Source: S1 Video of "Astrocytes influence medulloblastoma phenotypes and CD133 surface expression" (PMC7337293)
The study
The authors grow human medulloblastoma cells (Daoy line) in medium conditioned by primary neonatal rat astrocytes, or in control medium (DMEM), and test how the cells behave in culture and after transplantation into zebrafish embryos.

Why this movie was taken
It is the representative time-lapse of the transplant experiment. Daoy cells stably expressing mEmerald (green) were cultured for 48 h in one of the two media, then injected into the hindbrain ventricle of transparent 48 hpf Tg(flk:mCherry) embryos, whose vasculature is red. About 2 h later the embryos were mounted laterally in agarose and imaged live at 32°C. Confocal z-stacks were taken every 3 min for 24 h and rendered as a 3D view. The first and last frames each show a single view with no clock, scale bar or label. It is unsure which medium the cells came from, whether both conditions appear in succession, and whether the 150 frames cover the full 24 h.

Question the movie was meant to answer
How do the injected cells behave in the embryo over time, in position and in shape, and does the prior culture medium matter?

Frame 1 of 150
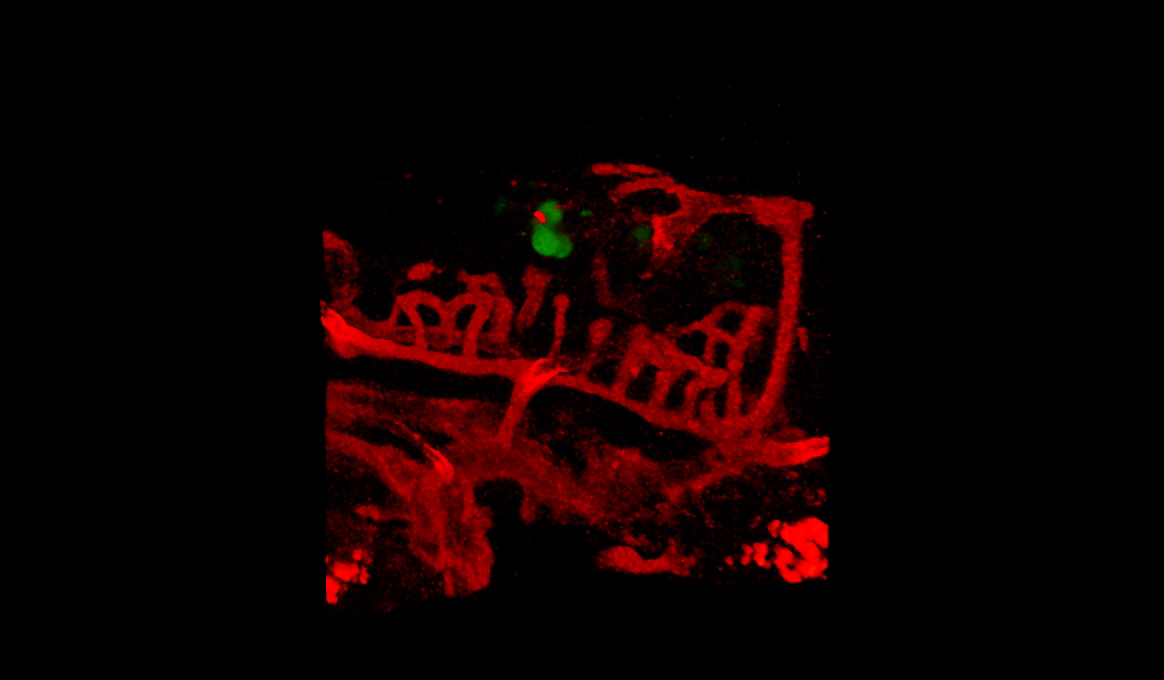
Human medulloblastoma (Daoy) cells sit in a living zebrafish hindbrain, a foreign but permissive host because adaptive immunity has not yet matured at this age. The mEmerald signal marks the tumour cells themselves, and flk-driven mCherry marks the endothelium. From the long ventral trunk, probably the basilar artery and primordial hindbrain channels, short central vessels climb and arch into the neural tissue. A tall vessel, perhaps the mid-cerebral vein, links this ventral system to a dorsal one, which would place the head on that side.

Injected cells start in ventricular fluid. To invade they must adhere to the ventricle wall, polarise their actin and push into neural tissue, possibly along vessels. The experiment asks whether 48 h of astrocyte-secreted factors beforehand changes that behaviour, though this frame does not reveal which medium was used.

About two hours after injection, the brightest tumour cells form a compact clump of a few rounded bodies dorsal to the central vessels, without visible protrusions, as expected of cells that have not yet spread. Fainter signals lie scattered toward the tall vessel; these may be deeper cells, weaker expressers or debris. A small mCherry-bright fragment overlaps the clump, but the projection cannot show whether they touch.

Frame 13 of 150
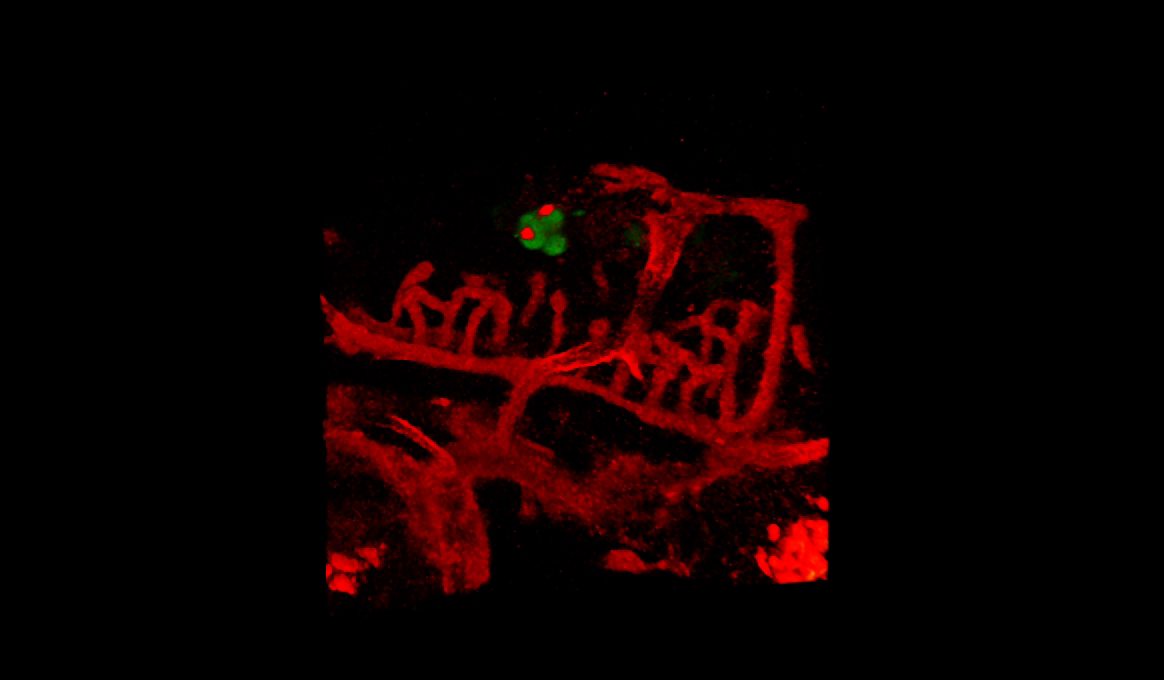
The tumour cells are rearranging within their cluster but have not begun to invade. The stacked rounded bodies separate into about four lobes, yet the cluster barely shifts relative to the vessels and sends out no visible processes. Rounded cells loosening or rolling over one another, with weak adhesion to the ventricle wall, would explain this; blebbing or a division is possible, but no division is resolved.

A second mCherry-bright body appears on the cluster late in the interval, beside the first. Host phagocytes carrying fluorescent material or endothelial debris are guesses, since flk does not normally mark macrophages.

A broad vessel now joins the dorsal vessels to a branch that bridges the ventral veins and the hindbrain trunk. It fills in from bright, open, cut-looking ends, so it drifted into the imaged volume rather than grew. Its course fits the near-side posterior cerebral vein, which in other embryos arises from just such a junctional vessel and meets the dorsal longitudinal vein at the hindbrain choroid plexus (PMC13078597, PMC7840183). The tall vessel is then still best read as a mid-cerebral vein. Faint tumour signals lie beside the broad vessel without clearly moving.

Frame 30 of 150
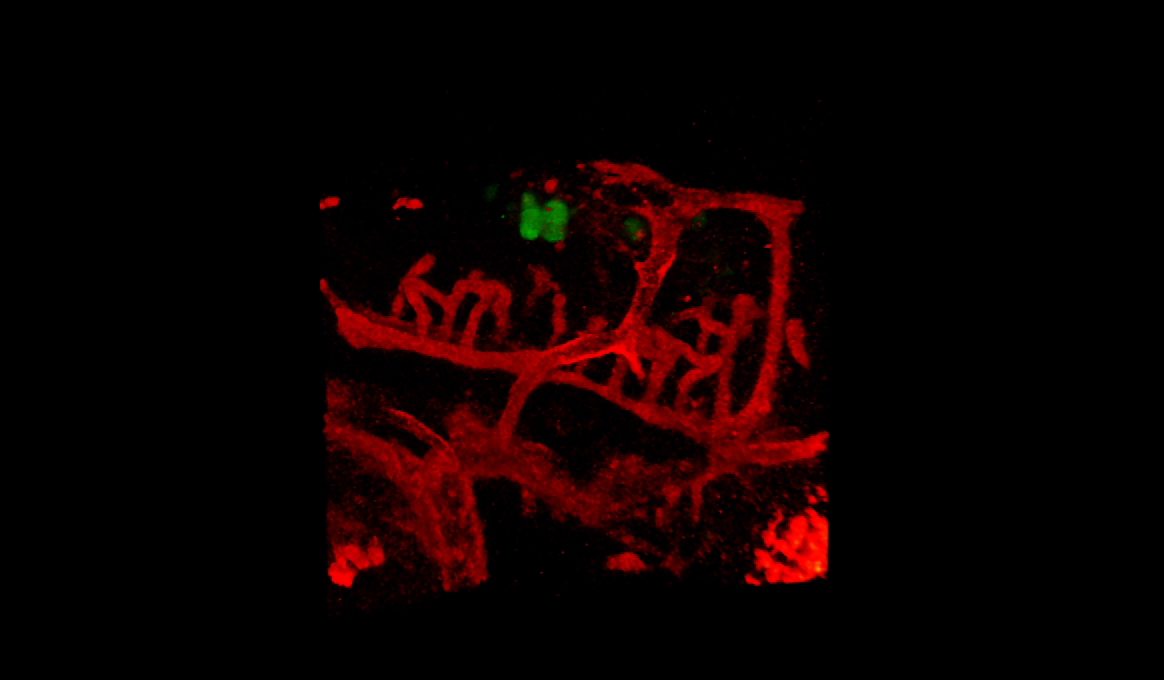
The tumour cells are still rearranging locally rather than invading. The four lobes draw into two closely apposed columns, with a small bulge at the dorsal tip of one, while the cluster stays in place without visible processes. Mutual adhesion without firm spreading on the ventricle wall probably keeps them rounded.

The mCherry-bright bodies are more mobile: only one remains on the cluster soon after the interval begins, and it crosses the tumour cells, then lingers just beyond their dorsal edge. Around frames 21–23 an irregular, branching body appears between the central vessels and the graft, comes within one or two cell widths of the tumour cells, then travels away along the brain, where others join it. This weakens my debris explanation and favours motile host cells, perhaps macrophages surveying the graft, though identity and contact are unproven. The tumour lobes show no obvious loss of mEmerald.

The broad vessel gradually narrows and gains a scalloped margin while the tall vessel keeps its width. Local remodelling is possible, as is a change in how much of it lies within the imaged volume. Beside it, a faint, rounded tumour signal becomes clearer, with mCherry specks overlapping it, but it does not migrate.

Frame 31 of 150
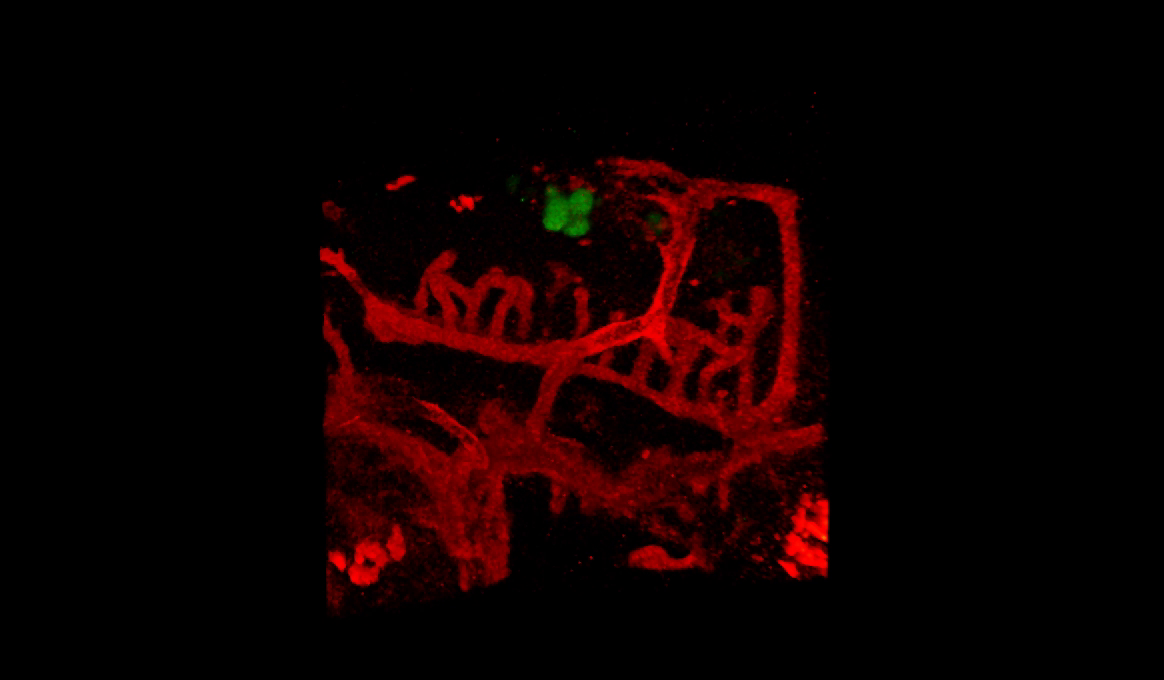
The tumour cells did not migrate over this interval: the whole head shifted and carried them along. Tumour cluster, central vessels and broad vessel all move by nearly the same amount in a single frame, far too abruptly and uniformly for crawling or growth. The tall vessel moves less, so the head probably also tilted slightly, through a twitch, growth pressing on the agarose or drift of the mount. Vessel segments entering the volume at one edge, and a body beside the tall vessel disappearing, fit this.

Relative to the vessels, the cluster holds its place and keeps its rounded lobes and dorsal bulge, still without visible processes. The fainter tumour signals dim, probably because their depth changed rather than because mEmerald was lost.

The irregular mCherry-bright bodies farther along the brain shift more than the vessels. They may be motile, but superficial cells in a tilting head would do the same, so their movement here adds no support for the macrophage idea.

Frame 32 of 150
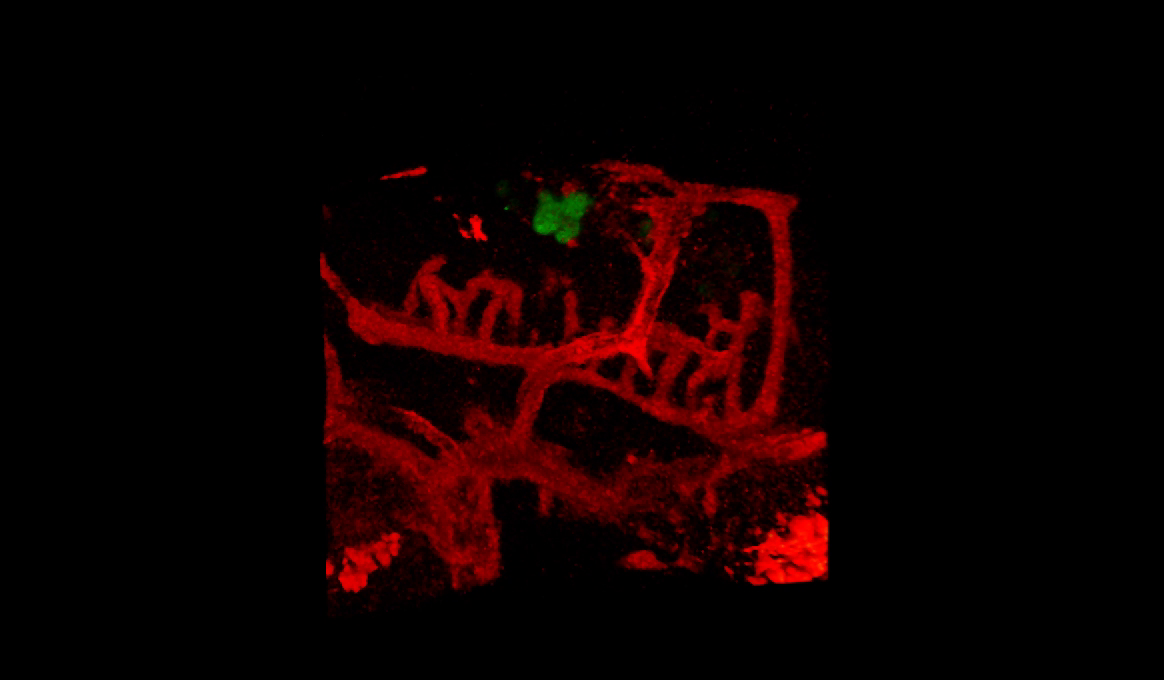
The head partly springs back from its jump, so the tumour's displacement is again passive. Vessels and tumour cells all return the way they came, but the broad vessel recovers most of its shift and the cluster less than half, as expected when structures at different depths rotate. The tilt probably also exposes the thin side branch on the broad vessel, since a sprout is unlikely to form within one frame. The tumour lobes stay together; their outline is less crisp and more angular at the dorsal edge, but that is too slight to call a protrusion.

The mCherry-bright bodies farther along the brain behave differently. One stretches into a thin streak and shifts dorsally, while the irregular one moves ventrally, both against the vessels' drift along the brain. My last note found no support for motility; these opposed paths and changing shapes now favour crawling host cells, possibly macrophages, though tilt still contributes. Another mCherry body now borders the cluster's ventral lobe, but contact is unproven.

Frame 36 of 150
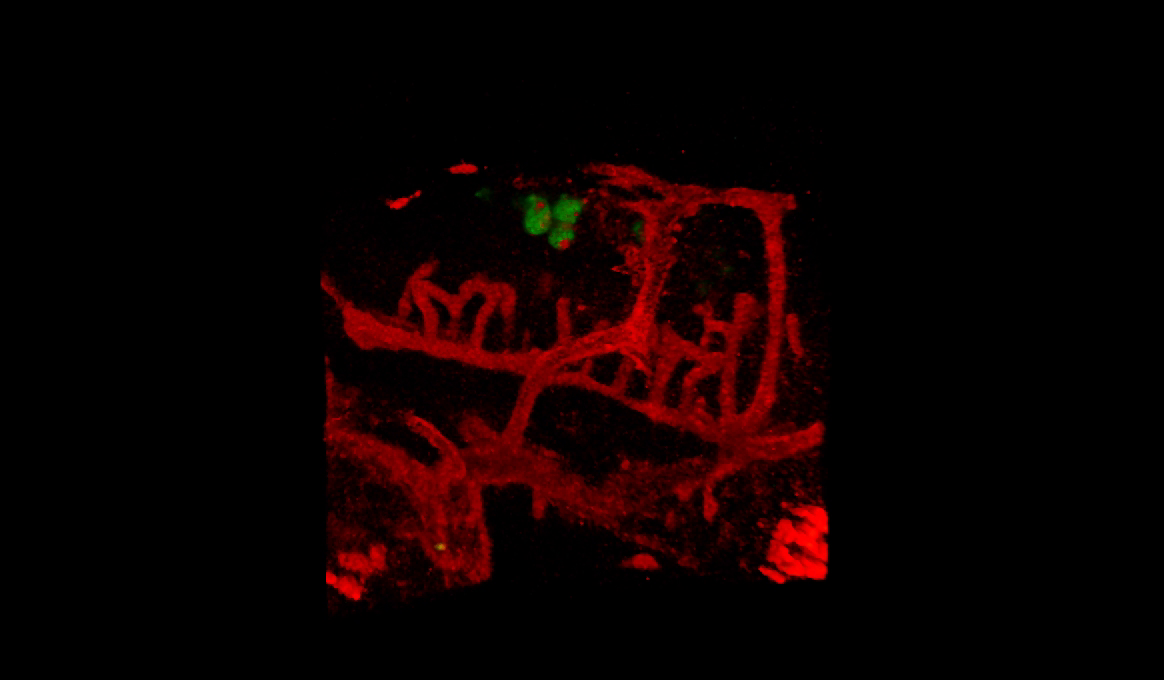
The tumour cells are loosening their mutual packing without dispersing. Dark gaps open progressively between the lobes, leaving a long body beside two rounder ones; weakening cell-cell contacts or rotation would both explain this. The head drifts only slightly now, and the cluster largely holds its place relative to the vessels, without clear processes.

The mCherry-bright cells farther along the brain are clearly motile. The irregular one moves up near the faint outlying tumour signal, contracts into a compact body, then moves away. By the end two elongated bodies occupy new positions, though which is which is uncertain. Such reversals and shape changes against nearly stable vessels strengthen the case for patrolling host cells, probably macrophages.

On the cluster, an mCherry body enlarges at the ventral lobe and another becomes distinct over the long body. Host cells probing or nibbling the graft are possible, but overlap in projection proves neither contact nor uptake. The broad vessel's edge turns ragged, more likely clipping by the imaged volume than sprouting.

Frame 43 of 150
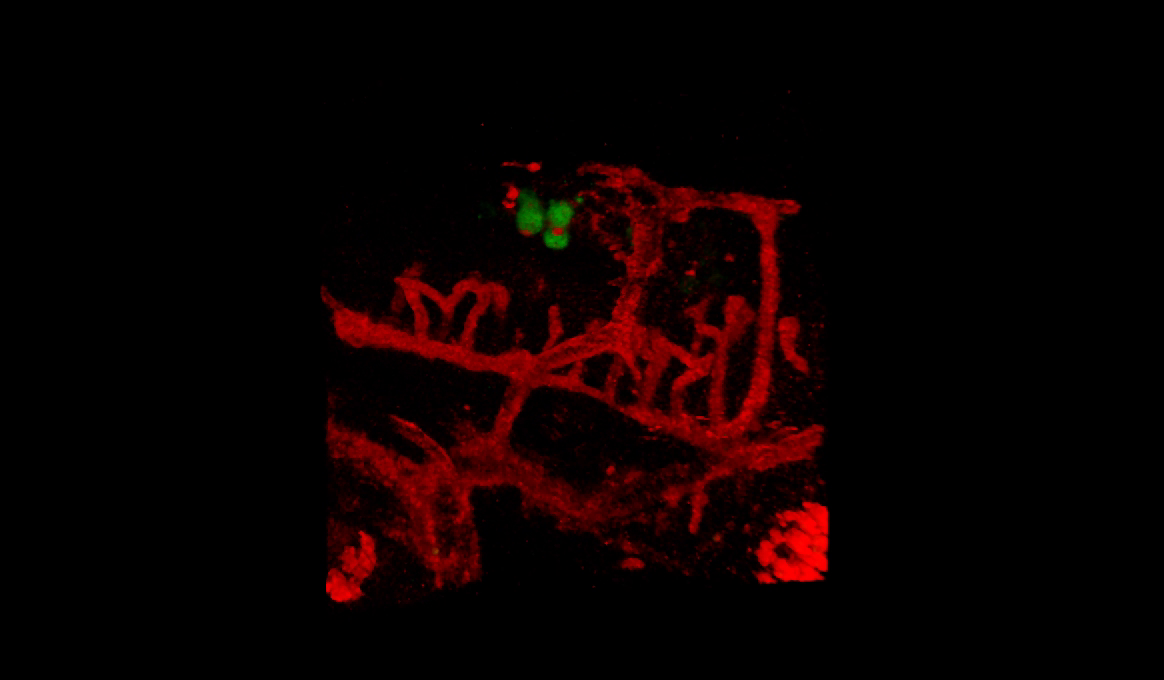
A motile host cell now reaches the graft, while the tumour cells themselves stay put. The irregular mCherry-bright cell first drifts ventrally, then turns and travels along the brain to the cluster's nearer edge. There it breaks up into a few rounded bodies, which shift dorsally along the long tumour lobe. A second one draws out nearby into a compact body with a thin tail. This directed approach fits macrophages drawn by dying cells or foreign material, though chance patrolling could do the same and flk does not identify them.

The faint outlying tumour signal dims as the first cell passes. Uptake is possible, but so is a depth change. At the paired lobes, an mCherry body moves from the ventral tip to the cleft between them, perhaps a host cell squeezing in or probing.

The tumour lobes remain rounded and drift only with the vessels. A small mEmerald speck appears beside them, perhaps a shed bleb, with no sign of invasion.

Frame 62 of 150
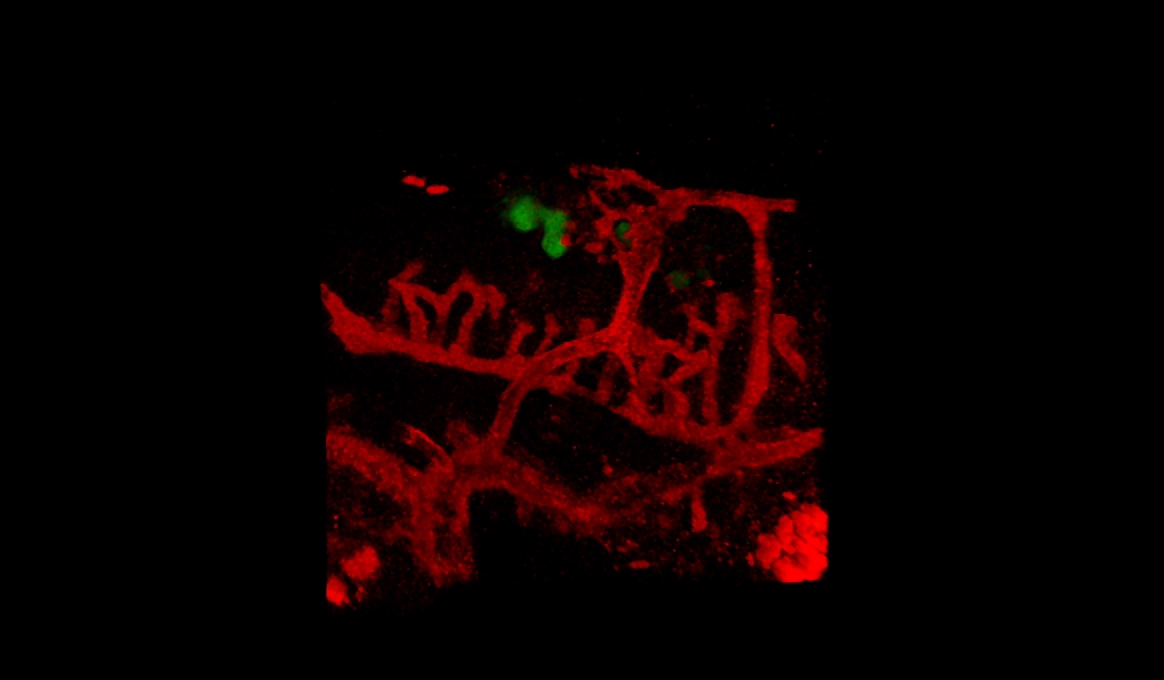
The host's motile cells leave the graft while its vessels sprout, and the tumour cells stay rounded and in place. Two mCherry-bright cells withdraw from the long lobe, at first angular or trailing fragments, and end close together farther along the brain. Both leave as coherent bodies, so last note's "break-up" was more likely a stretched shape, and probing by macrophages now fits better than settling to engulf the graft. A third body persists at the paired lobes, shifting from their cleft to the side facing the broad vessel.

The long lobe shortens and rounds with a blurred edge, perhaps rotating or retracting, without a clear invasive process.

Near the ventral trunk, a tiny branched tip lengthens steadily into a forked sprout and another stub emerges beside it. This gradual growth suggests central-artery angiogenesis, normal at this age; tumour attraction is unproven.

The rounded tumour signal beside the broad vessel brightens while mCherry strands gather round it. They run into the dorsal plexus and the broad vessel, so a vessel branch arching round a perivascular tumour cell is likelier than a host cell enclosing it. In other embryos the dorsal longitudinal and posterior cerebral veins build the choroid plexus network here at about this age (PMC7840183).

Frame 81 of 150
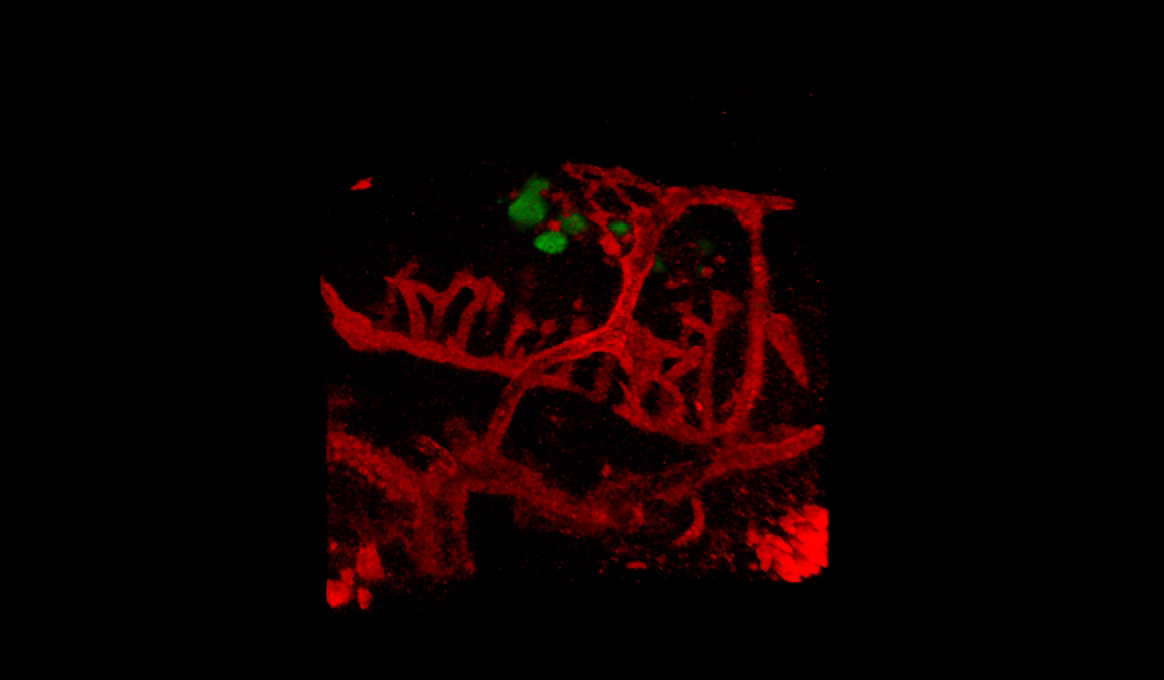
The tumour cells lose more of their mutual packing, and one part of the graft extends a broad process for the first time. The paired lobes part into two rounded bodies: one stays in place, while the other moves nearly a cell width toward the broad vessel against almost stationary vessels. An mCherry body persists in the cleft, so weakening adhesion or a host cell wedging between them would both fit. The larger body, about twice the projected area of the ventral cell and perhaps two cells, builds a blunt dorsal extension over many frames. Early polarisation, a large bleb or a second cell coming into view remain possible.

The earlier withdrawal of host cells was only temporary: one returns across the large body, draws into a streak at its edge, then leaves without removing obvious mEmerald. Such brief visits suggest macrophage-like surveillance. Another mCherry body condenses beside the broad vessel.

A thin vessel completes a loop from the dorsal plexus to the broad vessel around the perivascular tumour cell, probably choroid plexus angiogenesis that happens to enclose it. Beyond the broad vessel, a faint tumour signal also drifts toward that vessel. The central stubs gain little length, while farther ventrally a short vessel lengthens into a hook, consistent with normal angiogenesis away from the graft.

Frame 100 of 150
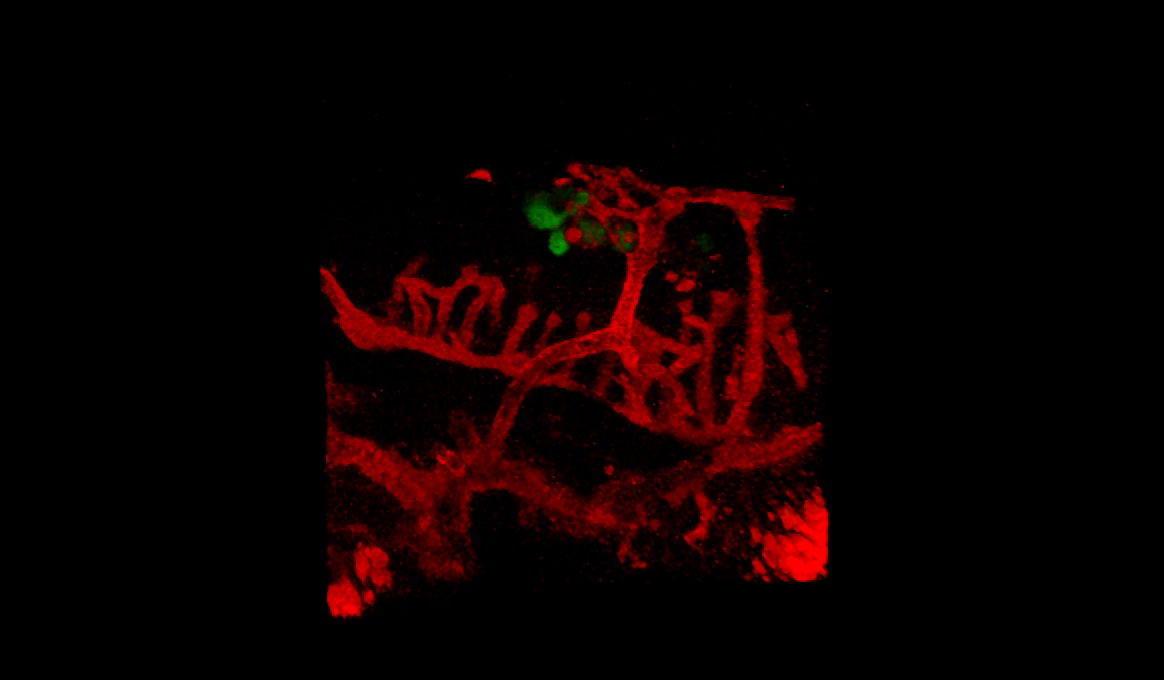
The tumour cells are moving toward the broad vessel as host cells keep passing through the graft. The large body advances by roughly half its own width and the neighbouring middle cell by a similar step, while the vessels and the ventral cell hold nearly still, so tilt cannot account for it. Active crawling, pushing by neighbours or drift in ventricular fluid could.

The large body's blunt dorsal extension swings toward the dorsal vessels and narrows, with a small lobe near its tip. Its persistence argues against an ordinary bleb, but by the end the body divides into a dimmer dorsal part and a brighter ventral one, so two overlapping cells may explain much of the shape. No cell has visibly penetrated tissue.

The ventral cell changes from a broad oval to a smaller, compact body; retraction or rotation would explain it. An mCherry body overlies it only briefly, while another stays in the cleft beside it. The perivascular tumour cell starts to slide ventrally inside its vessel loop and becomes fainter and patchy around an mCherry spot, consistent with host-cell wrapping or uptake, but also with overlap in depth.

The mCherry-bright body beside the broad vessel crosses it in projection and joins others beyond, again favouring patrolling macrophages. Central sprouts elongate little, while the ventral hooked vessel widens and branches.

